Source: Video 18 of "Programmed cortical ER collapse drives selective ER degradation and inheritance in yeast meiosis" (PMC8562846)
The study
The authors film diploid budding yeast (SK1 strain) in sporulation medium and ask how the endoplasmic reticulum (ER) is arranged and handled during meiosis and spore formation.

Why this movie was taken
It is the control for an artificial tethering experiment. In the partner strain, the plasma membrane protein Pil1 carries an anti-GFP nanobody that holds a GFP-tagged ER protein at the cell edge; here that tether is absent. Green is Rtn1, a membrane-shaping reticulon of the ER, tagged with GFP; magenta is mCherry-HDEL, a marker of the ER lumen. Single panel, time-lapse epifluorescence, one frame every 20 min, clock in h:min. Scale bar 2 µm.

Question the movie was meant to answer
Without an artificial tether, where are the ER membrane protein and the ER lumen marker over the course of meiosis, and does their distribution change?

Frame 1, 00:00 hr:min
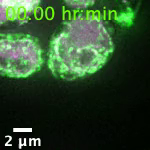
The diploid yeast cell keeps its ER as one continuous membrane system in two main domains: the nuclear envelope, and a cortical network of tubules and sheets held against the plasma membrane by tether proteins, with a few strands connecting them. Rtn1 normally favours curved tubules and sheet edges, while mCherry-HDEL fills the lumen, so together they report membrane and contents. In sporulation medium the nucleus undergoes two meiotic divisions and four spores form inside the mother cell. Other work shows that cortical ER leaves the plasma membrane late in meiosis. This control asks where the two markers go when nothing artificial pins the GFP protein to the cortex.

The ER is still largely cortical now: the GFP protein forms a bright, patchy band around the periphery of the central cell and its neighbour, with HDEL overlapping along much of it. Inside the central cell, both markers partly encircle a dark round area about 2 µm across, probably the nucleus. In the study's Scs2 strain the GFP protein draws a bright, closed ring around the nucleus; here the cortex dominates and the ring is partial, which favours Rtn1. The broad, diffuse mCherry region beside it is probably vacuole, where mCherry resists degradation. No divided nuclei or spores are evident, consistent with a stage before the meiotic divisions.

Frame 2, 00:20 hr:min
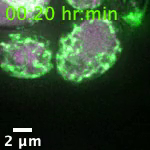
The ER membrane protein stays at the cell cortex, but the network beneath the plasma membrane has been remodelled. In the central cell, the fairly continuous band on one flank has become a coarse mesh of bright patches around small dark gaps, and HDEL still coincides with many of the patches, so membrane and lumen are rearranging together. Cortical ER is known to remodel within seconds to minutes as tubules extend, fuse and slide between tethering sites, so 20 minutes allows complete reorganisation without detachment. The cell has also shifted, and a different focal plane could account for part of the new pattern.

The partial ring around the dark round area is no longer distinct, which makes its identification as the nucleus less certain. The nucleus may have moved or left focus; a dim area elsewhere in the cytoplasm is another candidate. The presumed vacuole persists with its diffuse mCherry. Nothing yet indicates ER withdrawal from the cortex or a meiotic division.

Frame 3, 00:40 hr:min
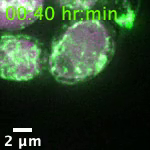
The central cell has gathered much of its peripheral ER into fewer, coarser masses, while the rest of the cortex keeps a thin layer. The open mesh of 20 minutes ago is mostly gone from one flank, which now carries one large bright clump, a few spots further inside and fine lines along the edge; the opposite flank still holds a thick band. HDEL overlaps the brightest GFP, so membrane and lumen probably remain together. A new focal plane could contribute, since the cells have shifted again. But in this study's HDEL and prospore-membrane movie the ER also gathers into coarse masses once two nuclei are present, so real bundling is plausible. The network is still mainly cortical: GFP at the rim averages about 1.2 times that inside. The paired fine outlines could be ER lifting off the plasma membrane, but movement during acquisition could also produce them.

The neighbour now shows a network across its middle, which could be its cortex seen face-on or ER already moving inward; one frame cannot separate these. The dim area beside the presumed vacuole persists, so it remains a candidate nucleus. No division or wholesale cortical withdrawal is evident in the central cell.

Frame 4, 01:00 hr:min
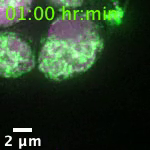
The central cell's ER appears to be leaving the cortex and filling the cytoplasm as a dense mesh across about two-thirds of the profile, with HDEL following much of it, so membrane and lumen still share one network. GFP at the cell's rim has dropped from about 1.2 times that inside to about 0.8, although the profile has kept its size. A cell seen nearer its top, with the cortical network face-on, could look similar, and the cell has shifted again. But in this study's HDEL and prospore-membrane movie the ER passes within minutes from coarse masses to just such a mesh as four young prospore membranes appear, so this cell may be entering the same step of meiosis II.

The mesh stops abruptly at the large, smooth mCherry compartment, which lacks most of the GFP, supporting its identity as vacuole. A purely cortical sheet might be expected to continue over it, so much of the mesh is probably ER deeper in the cytoplasm. The neighbour keeps a similar mesh and may be at the same stage. No nuclear ring or division is visible.

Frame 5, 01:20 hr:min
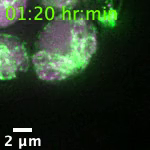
The central cell's cortical ER has collapsed inward and now packs into a thick crescent around the vacuole. The GFP protein is densest in the middle of the crescent, with some of it right against the vacuole's edge rather than under the plasma membrane, and GFP at the rim has fallen further, to about 0.7 of that inside. The vacuole takes up a larger, rounder share of the profile, so either it is pushing the cytoplasm aside or this plane cuts closer to its middle; a cut through the middle should have shown cortical ER edge-on as a bright rim, yet only sparse GFP spots line the cell edge beside the vacuole. The tethered Rtn1 strain, by contrast, keeps a bright GFP rim for hours, so the withdrawal here is probably real.

In this study's prospore-membrane movie a similar crescent, bent around the vacuole, follows the appearance of four young prospore membranes. Collapse during meiosis II is therefore the likely reading, although nothing here marks chromosomes or those membranes. The neighbour also looks brighter inside than at its margin.

At one pole, mCherry stands out where GFP is weak, perhaps small vacuoles or lumen-rich, reticulon-poor ER. Several small, dim areas are enclosed by ER, but none can be identified as a nucleus.

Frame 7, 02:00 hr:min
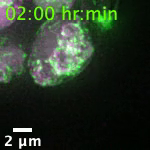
The collapsed ER is being sorted into rounded lobes. The dense crescent and its concentrated GFP core held through 01:40, when the core pressed against one flank, so the change to a coarse mesh came within the last 20 minutes. Now at least three lobes can be told apart, one at each pole and the largest, about 2.5 µm across, between them beside the vacuole. HDEL is relatively strong around their dim centres and GFP stronger outside. That would suit a daughter nucleus in each, since reticulons favour curved ER over the flatter nuclear envelope; in this study's prospore-membrane movie the crescent resolves into similar lobes as membranes enclose the nuclei. Neither the divisions nor those membranes are visible here, and the borders are incomplete.

The vacuole's smaller share of the profile fits either cytoplasm pressing into it or a new section, so it was not steadily pushing the cytoplasm aside.

Only GFP spots and a thin line remain at the cell edge, including beside the vacuole, and the rim is again about two-thirds as bright as the interior. Withdrawal has thus persisted, with residual ER left at the cortex.

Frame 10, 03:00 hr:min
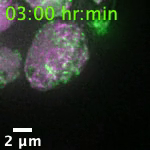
The central cell's ER has broken up from coarse, bright patches into a finer, more even speckle, and the two markers now overlap less. Most of this happened by 02:20, with the lumen-marker-rich areas spreading more gradually afterwards. Beside the vacuole and at one pole, HDEL is prominent where GFP is weak. If the GFP protein is Rtn1, these may be flatter ER or nuclear envelope that reticulons avoid, but vacuolar mCherry or movement between channels could also separate the signals. The dimmer GFP need not mean protein loss, as bleaching or refocusing would look similar.

A GFP-rich bar about 1.5 µm long stood out by 02:20 at the boundary between the middle lobe and one polar lobe and is still present, so this membrane domain outlasts the mesh around it. It may be collapsed ER squeezed between two growing compartments.

The cortical ER has not come back. GFP spots still line the cell edge, but the rim stays about three-quarters as bright as the interior, an hour and more after the collapse, which argues against a passing focus change. The individual lobes are harder to trace in the speckle, and no division is resolved.

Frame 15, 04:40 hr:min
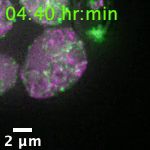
The central cell's ER is sorting into nested domains where lumen and membrane markers part further. HDEL now outlines several rounded profiles about 1.5–2 µm across. One formed a clear ring at one pole by 03:20 and stayed a recognisable HDEL-rich area, though its outline changed; others near the opposite pole became clearer from 04:00 onward. By 04:40 the GFP protein draws a larger ring, roughly 2.5 µm across, around the HDEL ring at that opposite pole. A nuclear envelope inside a newly bounded spore compartment would look like this, and Rtn1 would avoid the envelope, so these are probably daughter nuclei being packaged. The divisions themselves were not seen, and ER wrapped around other organelles is possible.

The little ER left at the cortex has changed too. Along one flank, the GFP-rich margin has thinned to scattered spots, while an HDEL-rich, GFP-poor patch appeared against the cell edge by about 03:40 and has persisted. GFP loss alone could be bleaching, but this lasting patch suggests local redistribution, or a compartment pressed against the edge. The rim as a whole remains dimmer than the interior, so the cortical withdrawal has lasted more than three hours.

The GFP-rich bar dispersed between 03:20 and 03:40. The large vacuole remains.

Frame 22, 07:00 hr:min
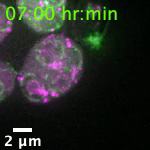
The cell has packaged its contents into what look like four spores, and then its vacuole lyses. From about 05:00 the GFP protein increasingly borders rounded compartments. At 07:00 it forms thin rims around profiles roughly 2.5–3 µm across, probably ER beneath the new spore membranes. The polar HDEL ring sits inside one rim, as expected of a daughter nucleus, although the divisions themselves were not resolved. From about 06:20, bright HDEL clumps with little GFP grew between the compartments and at the old cell edge, probably ER left outside the spores.

Between 06:40 and 07:00 the change was abrupt: most GFP spots along the mother's edge vanished and the vacuole's boundary blurred. In the same step, GFP inside the vacuole region rose by about 20% while mCherry there fell by about 15%, so the two compartments appear to have mixed. In the study's movie with a vacuolar membrane marker, cortical ER and the vacuolar membrane disappear together in the same way. Other work shows that vacuolar lysis releases proteases that destroy material excluded from spores (PMC6711709). Proteases could thus release or remove GFP from the remaining cortical ER while resistant mCherry persists.

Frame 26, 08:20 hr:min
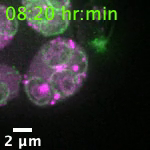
The four presumptive spores are consolidating their ER while the material left outside them compacts. In the spore between the polar one and the far flank, HDEL rings a dark centre, together about 1.5 µm wide, probably the nuclear envelope, and by 08:20 a smoother GFP border encloses it. This nested arrangement supports separate nuclear-envelope and peripheral ER domains being inherited by one spore, although focus may sharpen the border.

Outside the spores, the elongated HDEL clump at the mother's edge split into rounder bodies by 07:40, and compact bodies remain while a wedge persists between spores. They are probably condensed ER remnants, or mCherry that has survived degradation. Another clump over the polar nucleus rounded up by 08:00; it could be a spore vacuole or a remnant lying above or below.

The mother's edge has regained little GFP, so its loss was probably not refocusing. The former vacuole region also keeps its mixture of diffuse GFP and mCherry, with no vacuole re-forming, which supports lysis at 06:40–07:00. Spore rims nevertheless survive, so closed spore membranes probably shield their ER from the released proteases. The strongly GFP-labelled neighbour now shows curved internal borders too, suggesting it is forming spores.

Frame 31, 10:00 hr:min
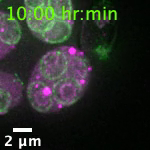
The mother cytoplasm has become a fluid in which remnants drift, while the spores keep their compartments. After holding its place for more than an hour, the HDEL-rich wedge between spores rounded up by 08:40 and shifted toward the vacuolar flank; at 09:20 the signal there is a long streak, as a body moving during acquisition would leave, and by 09:40 only small spots remain. It may have drifted out of focus, broken up or been degraded. Diffuse GFP in the former vacuole region faded slightly by 09:00 while diffuse mCherry did not, which fits continued digestion of the released GFP protein, though bleaching could contribute. By 09:40–10:00 diffuse mCherry fills much of the space around the spores, out to the opposite cell edge; because mixing had already begun at 07:00, this later spread may mainly reflect spores shifting or a new focal plane.

Inside the spores, GFP rims have become rounder and more continuous, and HDEL again rings a nucleus-like centre in the middle spore. Peripheral ER and probable nuclear envelope thus remain protected and separate. In the polar spore, the bright HDEL clump now lies beside the nucleus, favouring a spore vacuole over nuclear material, although a remnant lying above or below is possible. The strongly labelled neighbour now clearly contains GFP-rimmed spores.

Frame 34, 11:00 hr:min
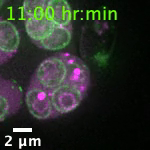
The spores have reached a fairly stable ER arrangement, while what is left outside them keeps moving. In the middle spore, the HDEL ring around the nucleus stays nested inside the GFP rim, despite blurring at 10:40, so the nuclear and peripheral ER domains seem settled. The fourth spore, on the side away from the old vacuole, shows its GFP rim best at 10:40, which supports the count of four.

HDEL-rich bodies outside the rims change place and number between frames, as expected of particles drifting in a fluid, lysed mother cytoplasm. Diffuse mCherry still surrounds the spores and no large vacuole has reappeared, further supporting lysis. The pair over the fourth spore could lie inside it or above it. The polar spore's bright body instead stays within its rim, now clearly apart from the nucleus, which strengthens the spore-vacuole reading.

One neighbour retains GFP fragments at its mother-cell edge, so clearance there is probably incomplete.

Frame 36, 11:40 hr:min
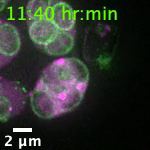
The mother cell has probably collapsed around its spores, turning a roomy sac into a tightly packed ascus. Between 11:00 and 11:20 its profile became smaller and narrower, and it then barely changed to 11:40. Spore rims marked by the GFP protein now form much of the outer edge, while mCherry is brighter in the gaps between spores, as expected if fluid left the lysed mother cytoplasm and concentrated the resistant mCherry that remained. Bright bodies now lie in some of these gaps. A roll or refocusing also contributes, since overlapping spores blur the interior, but neighbouring cells stayed similar, so a field-wide focus change is unlikely.

GFP still rims the outer spores, so their peripheral ER appears to survive the compaction. The middle spore's clear nuclear ring has gone from view, probably through reorientation. Individual spores cannot be followed across this jump: a bright body no longer sits in the polar spore, so my spore-vacuole reading is less secure. The left neighbour retains diffuse mCherry and edge GFP, suggesting it has not yet compacted.

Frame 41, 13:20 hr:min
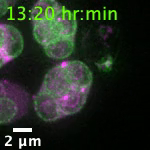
Ascus collapse now looks like a repeated late step, because two neighbours go through it at their own times. The upper neighbour's spores pack together between 11:40 and 12:00. The upper-left one loses its wide mCherry-filled margin between 12:00 and 12:20, and mCherry becomes bright between its spores. That strengthens the same reading for the central ascus and makes a mere roll less likely. A review describes vacuole rupture followed by compaction of the ascus as part of spore maturation (PMC10890087). The lower-left neighbour still has a roomy mCherry-filled sac, although its edge GFP spots disappear by 13:00, so cortical clearance can precede collapse.

In the central ascus, mCherry between the spores fades gradually, while GFP still rims them. Total mCherry falls by about a quarter from 11:40 to 13:20, against about a tenth for the lower-left sac, so degradation or leakage of the mother's remnants probably adds to bleaching. The bright HDEL bodies keep their places, probably trapped between spores. At 13:20 one of them looks smaller as HDEL comes to ring the centre of a spore inside its GFP rim, which suggests a shift of focus and shows that separate nuclear and peripheral ER domains probably survived compaction.

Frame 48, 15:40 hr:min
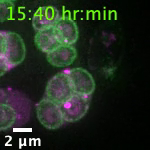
The spores have settled into a stable ER layout: GFP protein in a thin layer at each spore's periphery, probably cortical ER re-established beneath the spore plasma membrane, and HDEL relatively stronger around the centre, probably on the nuclear envelope. Four rounded rims are now visible together in the central ascus, firmly supporting the spore count. Most of the clarity arrived by 13:40 and persisted, while the upper ascus resolved more gradually; better focus probably explains the first step, as the earlier mesh may have been spore cortex seen face-on. Spore walls cannot be seen, but maturing walls could help hold the rounded shapes.

Little mCherry remains between the central spores, consistent with continued loss of mother remnants. One bright body looks larger and rounder from 13:40 and then keeps its place; it could be inside the spore or pressed against it. The lower-left neighbour still holds its roomy mCherry-filled sac, so collapse can lag cortical clearance by hours.

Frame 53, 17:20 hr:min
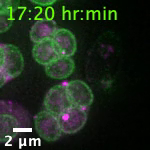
The spores have entered a quiet, probably dormant-like phase: across 100 minutes the central and upper asci keep the same spore arrangement, with GFP at each spore's periphery and HDEL relatively stronger inside. The lasting rims suggest that spore cortical ER is stable, although 20-minute sampling would miss faster tubule movements beneath the membrane.

At 16:00, HDEL briefly forms a clear ring, probably nuclear envelope, in the spore carrying the large bright body, while that body nearly disappears. Both revert by 16:20, so a focus shift is likely, which puts the body at a different depth from the nuclear midplane. It could still be inside the spore or lying on it.

Small bodies wedged between the central spores hold their places. In the roomy lower-left sac, bright particles change position and number between frames, consistent with its mother cytoplasm remaining fluid. That sac has still not collapsed, so its delay now extends more than four hours beyond the loss of its edge GFP.

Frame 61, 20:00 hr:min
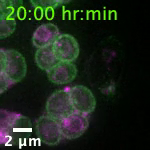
The last roomy sac, the lower-left neighbour, finally collapses, about seven hours after losing its edge GFP. Its spores first shift within the sac, and by 19:00–19:40 one lies against the near edge, as a fluid mother cytoplasm would allow. Then, between 19:40 and 20:00, the wide mCherry-filled margin disappears, that spore bulges at the boundary, and mCherry brightens beside it. Rapid fluid loss through a failing mother membrane would explain this, with the remaining mCherry squeezed between spores. The other asci barely change, so a field-wide focus shift is unlikely.

In the central ascus, an HDEL ring comes into view in the spore carrying the large body at 17:40, less clearly around 18:40, and most sharply at 20:00, when that body dims, repeating the focus effect at 16:00. The ring carries little GFP; the study's Scs2 strain instead shows bright GFP rings on nuclei through the divisions, so this fits Rtn1 better than Scs2 but does not prove it. Without the tether, then, the GFP protein ends mainly at the spore periphery, while HDEL persists inside spores and mCherry in mother remnants.

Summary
In budding yeast, the ER spans the nuclear envelope and a cortical network tethered to the plasma membrane; meiosis must divide it among spores built inside the mother. At 00:00 the GFP protein and HDEL largely overlapped in cortical ER, which had gathered into coarser masses by 00:40. Between 00:40 and 01:20 the cortical ER collapsed inward: GFP at the cell's rim fell from about 1.2 to 0.7 times that inside and stayed low, leaving only spots at the cortex. The ER packed around the vacuole, then sorted into lobes by 02:00. The markers then parted: HDEL outlined rounded profiles, probably daughter nuclei, and GFP bordered presumptive spores from 04:40–05:00. The divisions themselves were not resolved. Between 06:40 and 07:00 most remaining GFP at the mother's edge vanished as GFP and mCherry mixed across the vacuole's boundary, consistent with vacuolar lysis, which is known to destroy excluded material (PMC6711709). HDEL-rich clumps remained outside the spores and later drifted. The central mother cell shrank around its spores at 11:00–11:20; neighbours did so between about 11:40 and 20:00. Four spores with GFP rims were clear from 13:40 and stayed stable, with HDEL stronger inside, probably partly on nuclear envelope.

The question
Yes, the distribution changes. Without the tether, both markers begin mainly at the mother's cortex (00:00), move together into the cytoplasm between 00:40 and 01:20, and do not return. In the tethered Rtn1 movie the GFP rim instead stays bright until about 07:00, so leaving the cortex is what the tether prevents. By 07:00 GFP rims the spores and the last cortical spots are gone, while HDEL lies on probable nuclei and in bodies outside the spores. The end state is clear at 20:00: GFP at the spore periphery, HDEL inside spores and mCherry in remnants. The meiotic stage of collapse is inferred: the same sequence in the study's prospore-membrane movie accompanies four young prospore membranes, so meiosis II is likely. Rims could also contain newly made protein. The lack of bright nuclear rings, which the Scs2 strain shows, supports Rtn1 as the GFP protein.

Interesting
1. Cortical clearance and ascus collapse are separable. In the central cell collapse follows clearance and apparent lysis by about 4 h 20 min, close to the delay in the tethered Rtn1 movie and the vacuole-marker movie. The lower-left ascus took about 7 h, losing its edge GFP by 13:00 and collapsing at 19:40–20:00. A separate event, perhaps mother membrane failure, may trigger collapse. I am fairly confident of the delay, not the cause. A plasma membrane marker, a vacuole marker and an impermeant dye would order the events.

2. GFP and mCherry persist differently outside spores. HDEL-rich, GFP-poor clumps grew from about 06:20, before the apparent lysis, so they may begin as ER lacking the GFP protein; afterwards mCherry's resistance to proteases could keep them bright. Confidence is moderate. Swapping the fluorophores and filming protease-deficient cells would separate these.

3. HDEL differs between sister spores. At 20:00 one spore in the central ascus, and one in the upper, is much brighter. This could reflect unequal inheritance, new expression from a segregating marker, or focus. Confidence is low. Z-stacks, homozygous versus heterozygous markers, and photoconversion to separate old from new protein would test it.

